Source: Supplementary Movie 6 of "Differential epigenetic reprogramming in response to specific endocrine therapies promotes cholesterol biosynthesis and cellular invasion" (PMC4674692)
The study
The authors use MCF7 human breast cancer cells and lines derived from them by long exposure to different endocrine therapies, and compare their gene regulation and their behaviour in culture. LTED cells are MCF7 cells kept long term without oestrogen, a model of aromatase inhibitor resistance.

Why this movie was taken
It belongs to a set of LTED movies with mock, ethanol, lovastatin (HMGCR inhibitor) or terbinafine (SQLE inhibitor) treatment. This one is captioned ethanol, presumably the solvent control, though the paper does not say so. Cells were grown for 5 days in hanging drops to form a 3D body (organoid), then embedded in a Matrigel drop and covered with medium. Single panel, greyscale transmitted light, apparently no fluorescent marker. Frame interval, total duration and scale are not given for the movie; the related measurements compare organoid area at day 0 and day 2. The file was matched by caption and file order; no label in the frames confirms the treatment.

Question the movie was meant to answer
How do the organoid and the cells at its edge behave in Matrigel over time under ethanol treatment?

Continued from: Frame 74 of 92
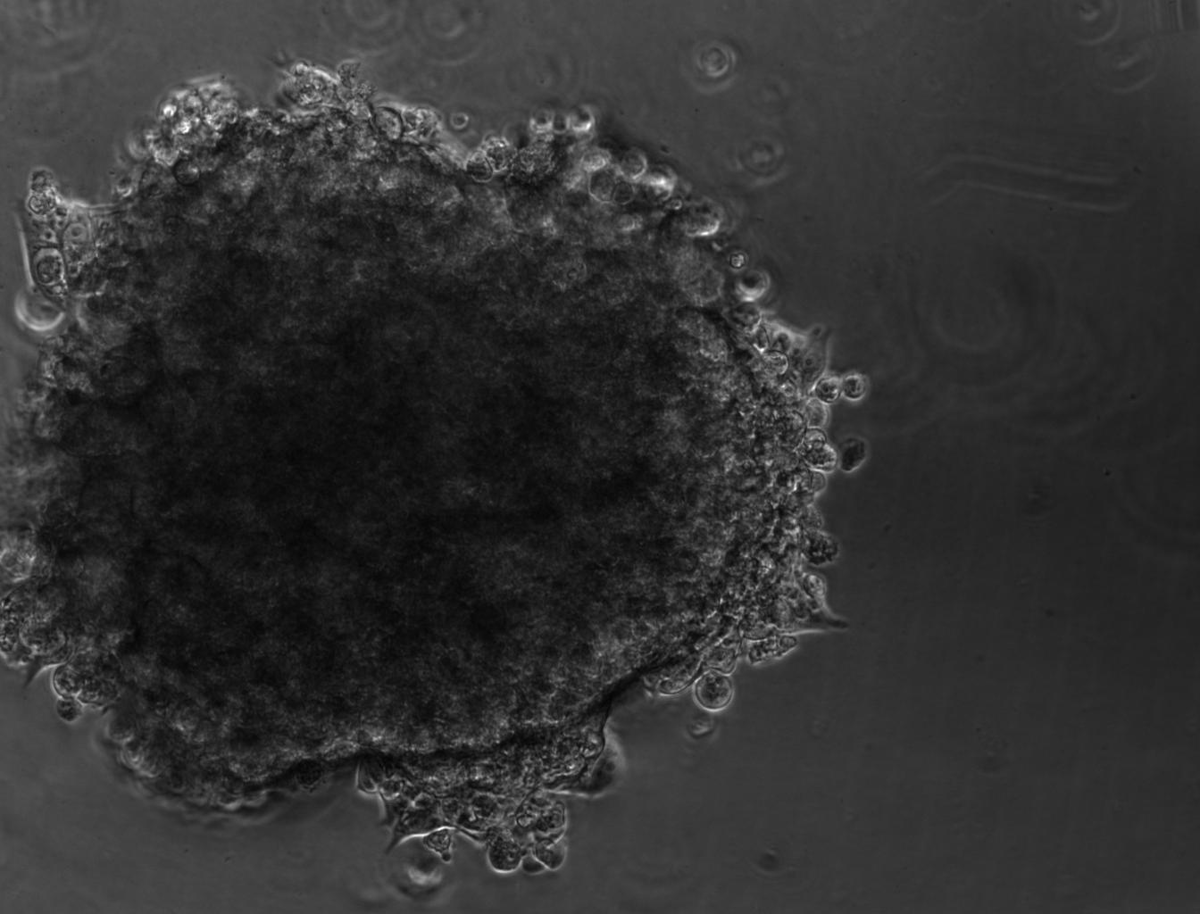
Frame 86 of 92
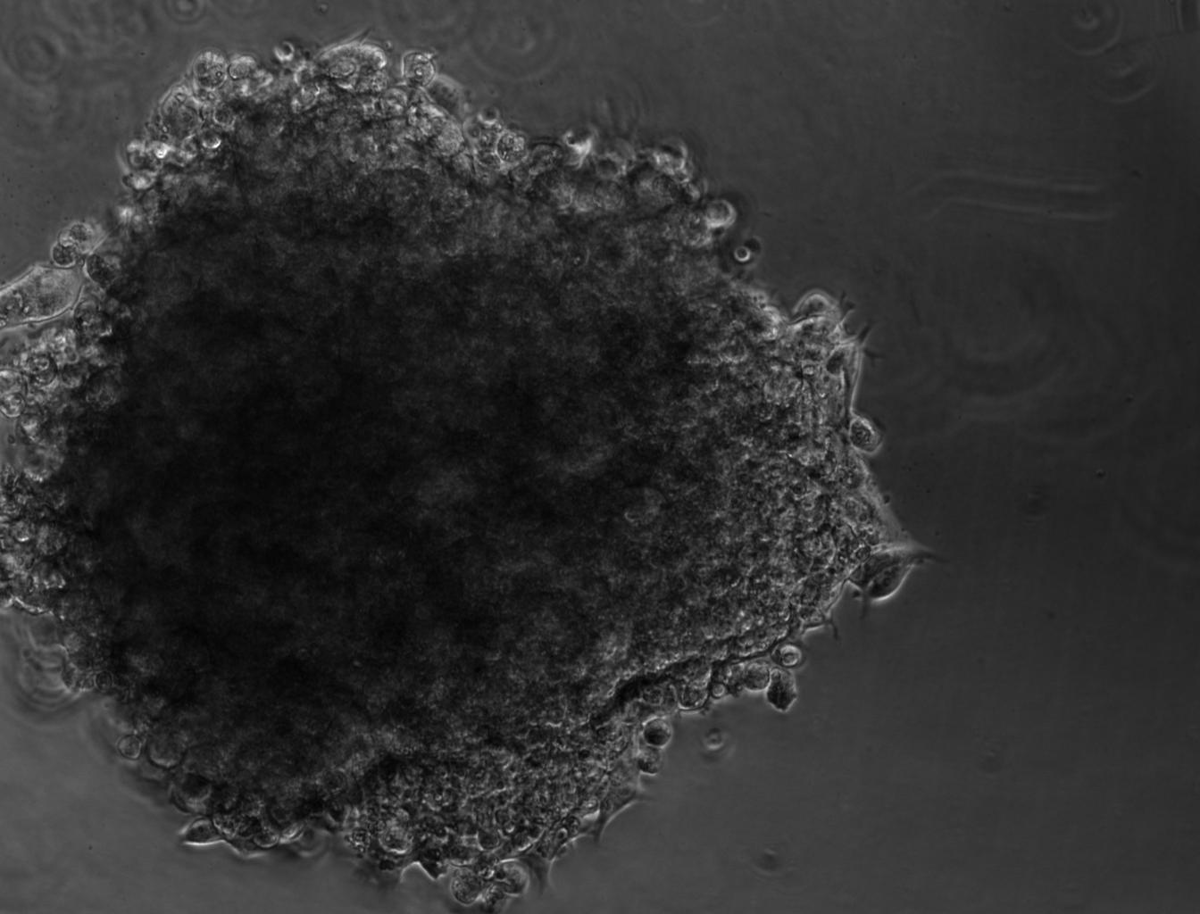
Edge cells on the opposite rim switch from rounded and loosely packed to spread and anchored, and the tissue behind advances with them. Their first spike vanishes at once, but by mid-interval, at frame 79, a new pointed tip forms higher on that rim and persists, carried steadily outward by about a tenth of a diameter with a broad cohesive corner behind it. Cells keep rounding out beside it until, late on, a long, taut border lined by an elongated cell replaces part of the beaded row. In other cells and cell assemblies, convex front edges crawl on focal adhesions while concave ones form actin cables [PMC10482382]; a similar division of labour would fit here.

Adhesion also fails abruptly. At frame 77 the upper flap recoils and leaves the rounded pair from its tip free in the gel. The pair stays unattached for about seven frames, then meets the rim again by frame 84, while the flap re-extends as a broad sheet. Recoil fits the sudden loss of an integrin-based anchor under tension.

The lower wedge widens and blends into the body as the notch beside it fills, and pointed cells appear on the neighbouring rim.

A gel body is drawn steadily toward the upper rim and the far fibre follows less, while other distant bodies barely move, supporting traction. Advance remains collective and short, with no long strand; proliferation could contribute.

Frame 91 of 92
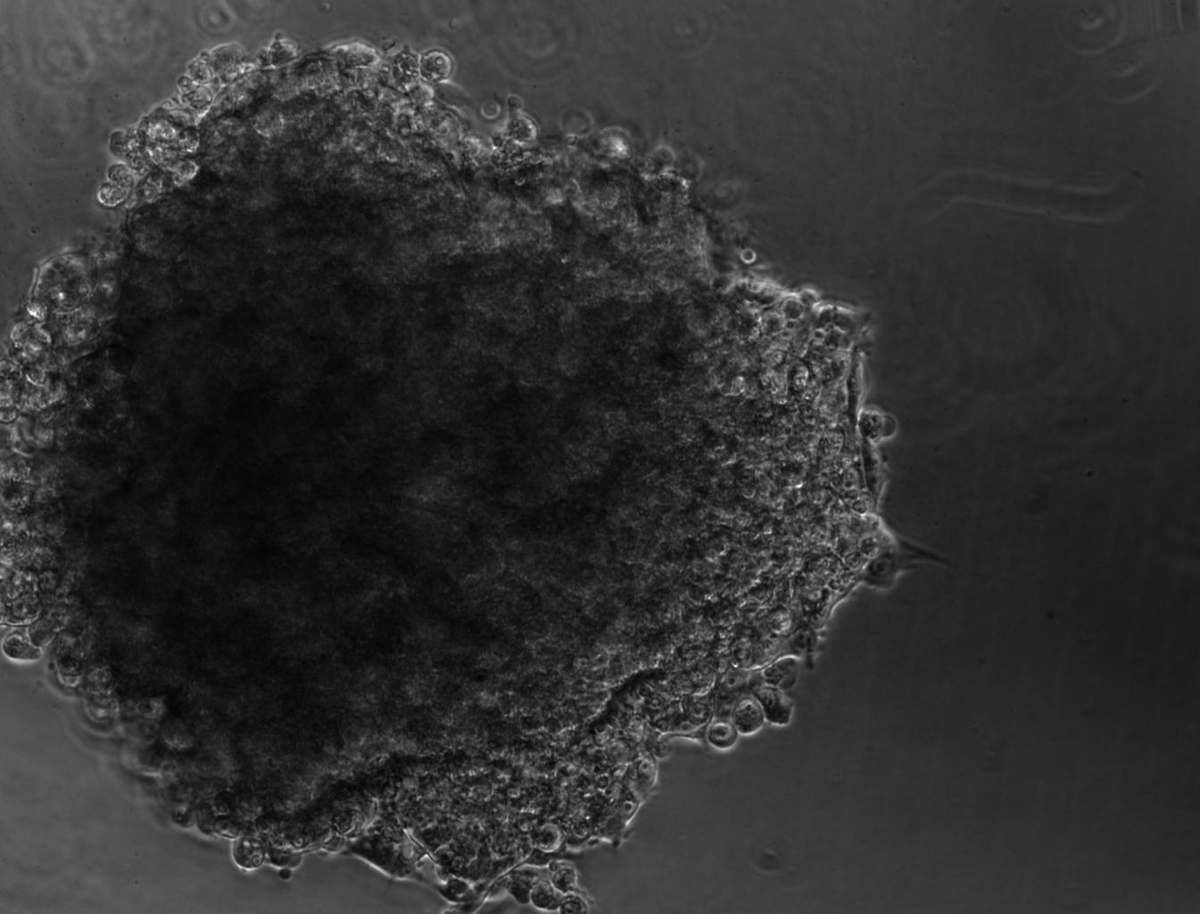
The edge cells keep sorting between two states: anchored and stretched in a few places, rounded and clustered in others, with the main body almost unchanged. On the opposite rim the pointed tip holds throughout, outlasting many of the earlier protrusions, and a long, thin cell still lines the taut border above it. The spread cell beside the tip rounds up while the spike remains, probably as cortical tension pulls its body back around a persistent integrin-based anchor. A gel body facing this rim moves slightly inward while others hold still, fitting local traction.

The lower wedge gains stretched, pointed cells with inward-curving borders, though rounded cells still cluster at its tip.

The upper leading flap does the reverse, shortening step by step from a broad sheet into a smooth dome, then a granular bulge. Its spreading was therefore reversible, perhaps through lost adhesion, although late defocus hides its cells. Rounded clusters beside it suggest that shedding, death or division continue. No long strand invades.

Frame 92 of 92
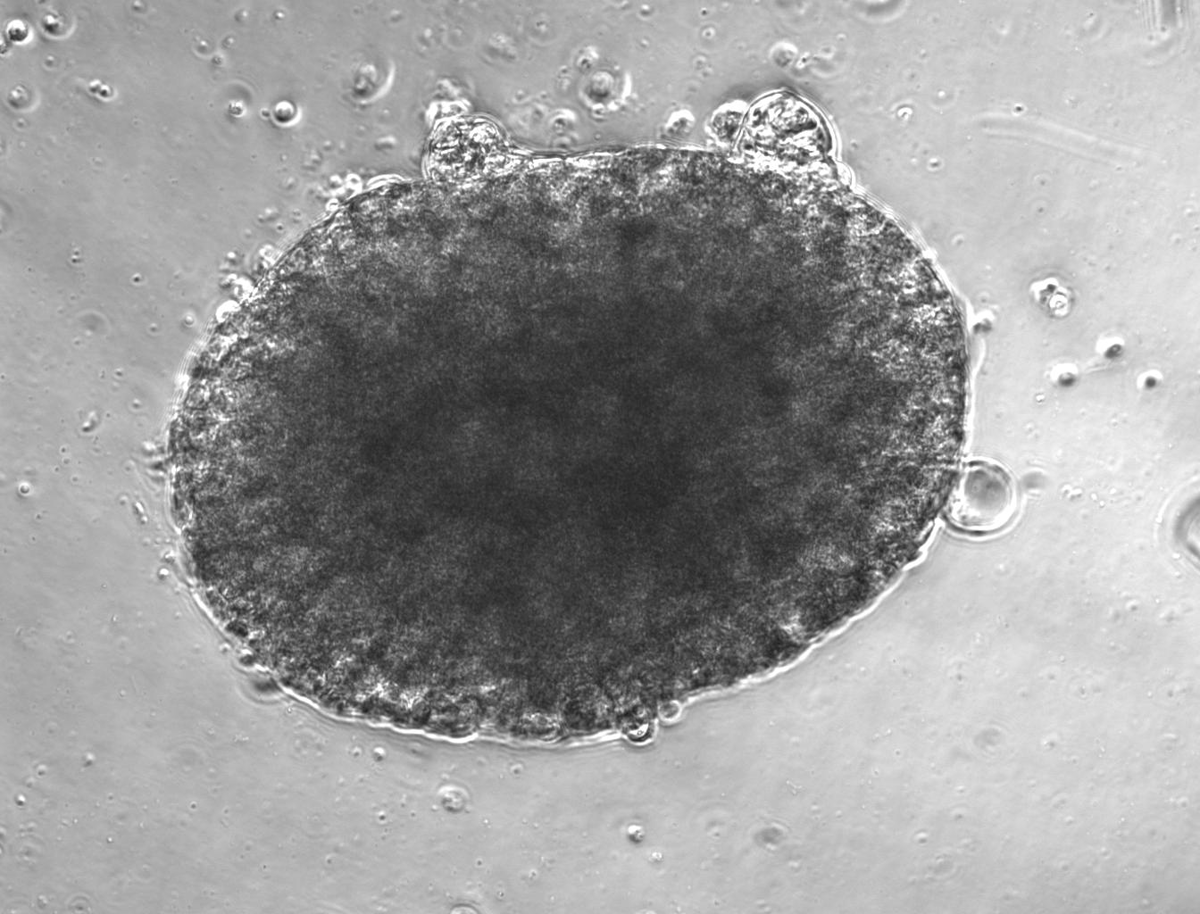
The organoid has not healed its edge or gone back to being smooth. The movie has returned to its opening state, because the two rounded clusters, the clear end sphere and the surrounding gel bodies all reappear together, which living tissue could not do in one step. The organoid here is 3-5% larger than at the start and the gel bodies beside it lie farther out, as expected just before the first compaction. This frame therefore adds no new event, but sets start against end.

Across the experiment, LTED cells turn a compact, smooth-bordered oval into a larger, irregular body with rounded cells, multicellular bulges and a few anchored spikes. The part still in view late on covers about 1.4 times the starting area and about 1.7 times the area at its most compact, both minimum figures, and the far fibre keeps its length, so magnification is unchanged. The late rim lets more light through than the core, suggesting that thinning and spreading contribute; proliferation and looser packing probably do too. Death may accompany this. With no inhibitor in this movie, the role of cholesterol synthesis stays untested.

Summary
LTED cells begin as a cohesive aggregate, probably held by E-cadherin junctions and surface actomyosin tension, then loosen at the edge and grip Matrigel. No frame interval is given, so times are frame numbers. In frames 1-15 the organoid compacts and rounds: projected area falls by roughly 15-19%, most of it by frame 7, the oval becomes nearly circular, and the attached clusters are absorbed. Nearby gel bodies move partly with it, suggesting mechanical coupling. By frame 27 blisters swell on one shoulder, and by frame 39 they contain cell-sized bodies. In frames 39-60 the smooth rim gives way to rounded, blebbing cells, first on the shoulder and leading flank, then around the lower and opposite rims. From about frame 62, cohesive wedges, flaps and pointed cells advance, retract and re-form. One tip persists and advances from frame 79 to the end, while a flap recoils at frame 77 and leaves a cell pair free in the gel for about seven frames. The visible area ends at about 1.4 times the starting area. Frame 92 returns to the opening state and is not a biological endpoint. Its organoid is slightly larger than in frame 1, so it probably comes from just before it.

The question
The movie answers this partly. Under the captioned ethanol treatment, the organoid first contracts and rounds with a smooth border (frames 1-15). Its edge then loosens into rounded cells (frames 49-60), and finally spreads as short, multicellular, reversible projections with a few anchored points (frames 62-91). No long strand invades, and dispersal of single cells is limited: the clearest detached pair meets the rim again by frame 84. The mock-treated LTED movie shows the same order of events (12-16% area loss by frames 8-15, shoulder blisters, loosening, then pointed cohesive projections), so nothing here points to an ethanol effect. The lovastatin and terbinafine organoids also compact, by about a fifth, and later enlarge, but their late rims carry mostly rounded cells and fewer pointed, stretched ones. That is one organoid per condition and only a hint. Causes stay open: transmitted light cannot separate proliferation, death, blebbing and migration. Late area is a minimum because part of the organoid leaves the field. Without a time scale, day 0 and day 2 cannot be assigned.

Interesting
First, blisters swell, subside and collapse on a contracting surface (frames 3-27), and cell-sized bodies later appear at the same shoulder. Clear blisters also form on the mock and terbinafine organoids, so they are not peculiar to ethanol. Tissue pressure may force fluid and cells through weak sites. The swelling is clear, but its cause is a guess. Fluorescent dextran, a membrane label and a caspase reporter, with and without blebbistatin, would test it.

Second, edge loosening is strongest on the flank facing the organoid's displacement (frames 39-53). Uneven traction or local matrix softness might drive both. Gel beyond the opposite flank stays nearly still, so the displacement is real, but this is one organoid. I am moderately sure of the association. Bead-based traction mapping with E-cadherin imaging across many organoids would test it.

Third, edge cells switch repeatedly between rounded clusters and stretched, anchored shapes. One tip lasts from frame 79 to 91 while a cell beside it rounds up, yet an equally broad flap recoils within one frame (76-77). Adhesion turnover may limit invasion. The reversibility is clear; its link to invasion is speculative. Live paxillin and actin reporters, a nuclear label to score division, and β1-integrin blockade would test it.

